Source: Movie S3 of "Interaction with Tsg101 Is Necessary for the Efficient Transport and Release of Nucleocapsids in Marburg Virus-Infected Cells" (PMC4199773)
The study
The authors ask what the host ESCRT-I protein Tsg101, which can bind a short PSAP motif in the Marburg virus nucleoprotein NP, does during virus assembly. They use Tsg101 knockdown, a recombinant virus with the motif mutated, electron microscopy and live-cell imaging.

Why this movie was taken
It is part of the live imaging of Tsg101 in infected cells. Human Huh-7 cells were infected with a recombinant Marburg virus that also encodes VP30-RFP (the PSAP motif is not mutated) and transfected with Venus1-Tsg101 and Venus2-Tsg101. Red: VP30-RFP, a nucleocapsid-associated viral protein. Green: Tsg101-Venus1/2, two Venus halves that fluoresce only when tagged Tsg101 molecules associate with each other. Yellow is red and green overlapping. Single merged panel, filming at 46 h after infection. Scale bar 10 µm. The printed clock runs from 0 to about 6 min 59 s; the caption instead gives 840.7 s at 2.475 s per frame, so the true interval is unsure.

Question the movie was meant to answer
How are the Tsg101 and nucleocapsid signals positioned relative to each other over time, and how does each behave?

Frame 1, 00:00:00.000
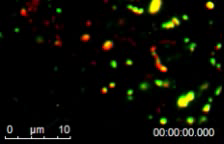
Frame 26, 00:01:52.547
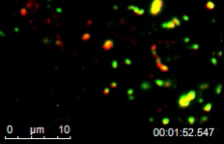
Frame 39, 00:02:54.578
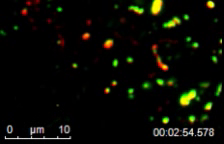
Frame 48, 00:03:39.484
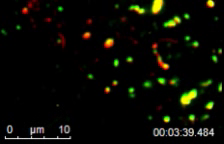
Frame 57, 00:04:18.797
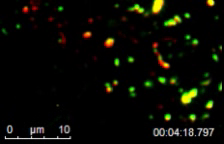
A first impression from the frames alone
Tsg101 forms separate patches at fairly even intervals along the VP30 string. Seen: the string alternates VP30-rich stretches with Tsg101 patches near its upper end, at its middle and at its lower end, and the order is still recognisable at the end of the movie. The patches lie very roughly 1.3-1.5 µm apart, estimated from the close-ups. Known: Marburg nucleocapsids are rods just under 1 µm long. Inference: several nucleocapsids may lie end to end with Tsg101 at their ends or junctions rather than coating their sides, or separate Tsg101 vesicles may dot a filament or protrusion. Preferential loading at ends would be a new detail of how the NP motif is used. With three patches and limited resolution, regular spacing is only suggestive.

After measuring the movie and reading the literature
Separate Tsg101 spots along one viral string
One bent string of Marburg nucleocapsid protein in one infected cell keeps at least three separate spots of the host protein Tsg101 throughout the film, but their apparent even spacing rests on two gaps and disappears when a fainter fourth spot is counted.

The decisive tests cannot be run: there is one string (1 of 1, one cell, one movie), no EM or membrane label, and no live mutant with Tsg101. Regular spacing, tested here, came out against the claim.

What is seen: a bent, VP30-rich string keeps separate Tsg101-Venus patches from start to end. Three main maxima, at about 1.4, 2.8 and 4.2 µm, appear in 6 of 6 time windows; 52 of 60 short bins show exactly three peaks and 8 show four. Green/red ratios swing too strongly for bleed-through, and colour misregistration is about 0.1 µm. The same path placed elsewhere meets three green maxima in only 6-40 of 20,000 trials, so chance overlap is unlikely. Binding is not shown: patches move with the string, but so does a free Tsg101 punctum beside it.

What goes against even spacing: the two main gaps are near equal, 1.42 and 1.39 µm, and that alone has a chance near 2% in one chosen string. But the upper patch is double, with a fainter spot at 0.77 µm that becomes its own peak later. Spots of near-optical width require five or six sources with gaps of about 0.4-1.4 µm, though such fits are not unique. Tsg101 puncta elsewhere in this cell lie 1.4-2.0 µm apart anyway. The lowest patch sits on the brightest VP30, so there is no strict alternation.

Nucleocapsids joined end to end are not supported: their mean length is about 0.80 µm, which 1.4 µm gaps do not match. Nor are they excluded. The idea of Tsg101 at a nucleocapsid end is not new: the paper's Fig. 10 draws it, and IQGAPs are reported at one end of nucleocapsids. Other VP30 structures in the cell do not settle it: injected patches were recoverable on two arcs, where the real signal was weak, one weak spot near the middle of one arc, while a crescent has a spot near one end.

The most ordinary reading is a thin VP30 assembly with irregular Tsg101 granules, like the one inclusion measured in Movie S2, with 6-8 granules 0.7-3.0 µm apart, and as the paper describes for inclusions. Docked endosomes on a protrusion remain possible. Fixed-cell panels show that Tsg101 on nucleocapsids needs the motif (Figs 8E, 9B), but not for this string. What remains new is only a description of one string.

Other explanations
(1) Tsg101 endosomes docked on a filopodium or protrusion holding nucleocapsids or virions, about 22%. For: Tsg101 puncta elsewhere in this cell have median nearest-neighbour distances of 1.4-2.0 µm, like the patches; non-specific co-motion. Against: overlap of three by chance is rare.
(2) Nucleocapsids end to end with Tsg101 at ends or junctions (the reader's), about 8%. For: two near-equal main gaps; the paper's own model, Fig. 10, draws one Tsg101 at one end of each nucleocapsid; IQGAP1-3 lie at one end of nucleocapsids; a VP30 crescent has a Tsg101 spot near one end; seven virions more than twice normal length had nucleocapsids in one direction. Against: mean nucleocapsid about 0.80 µm versus 1.4 µm gaps; fourth peak; lower patch on the VP30 maximum; one weak patch on another VP30 arc is near its middle.
(3) Bleed-through, registration or compression: below 5% for the main patches; sources closer than about 0.6 µm are not secure.
(4) Irreversible split-Venus and overexpression exaggerating clumps: possible alongside any of these (irreversibility stated), untested.

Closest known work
Nearest opened: PMC4199773 (source): Tsg101 granules in inclusions, Tsg101 on single nucleocapsids, and an end-located Tsg101 in the model drawing. Left as new: only that one string in one cell carries several stable patches. PMC12886712 (opened, passages): IQGAP1-3 at one end of ~1 µm nucleocapsids; not Tsg101, not a multi-patch string. PMC3217011 (opened, passages): nucleocapsid about 804 nm, polar, some virions probably with more than one genome; no Tsg101. PMC3217271 (opened, passages): punctate split-YFP Tsg101-eVP40 complexes; Ebola, no string. PMC4339578 (not opened, abstract only): super-resolution of ESCRT proteins at HIV-1 assembly sites.

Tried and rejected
Rejected as source of the main patches: bleed-through, colour shift, drift, splice jump, saturation, random overlap. Rejected as a claim: regular spacing (n = 1). Withdrawn: my earlier statement that other VP30 arcs carry almost no Tsg101. Three injected patches at the string's G/R were recovered on 2 of 2 arcs, so the method could see them, but the real arcs gave one weak peak (green 11 on red about 32) and two near-background peaks (green 5 or less), and a crescent has one spot near an end (green up to 29). Inconclusive: co-motion. Not done: direction-resolved offset in single moving nucleocapsids, limited by pixel size and possibly sequential channels. PMC searches for Tsg101 puncta along filaments gave no Marburg match beyond the source.

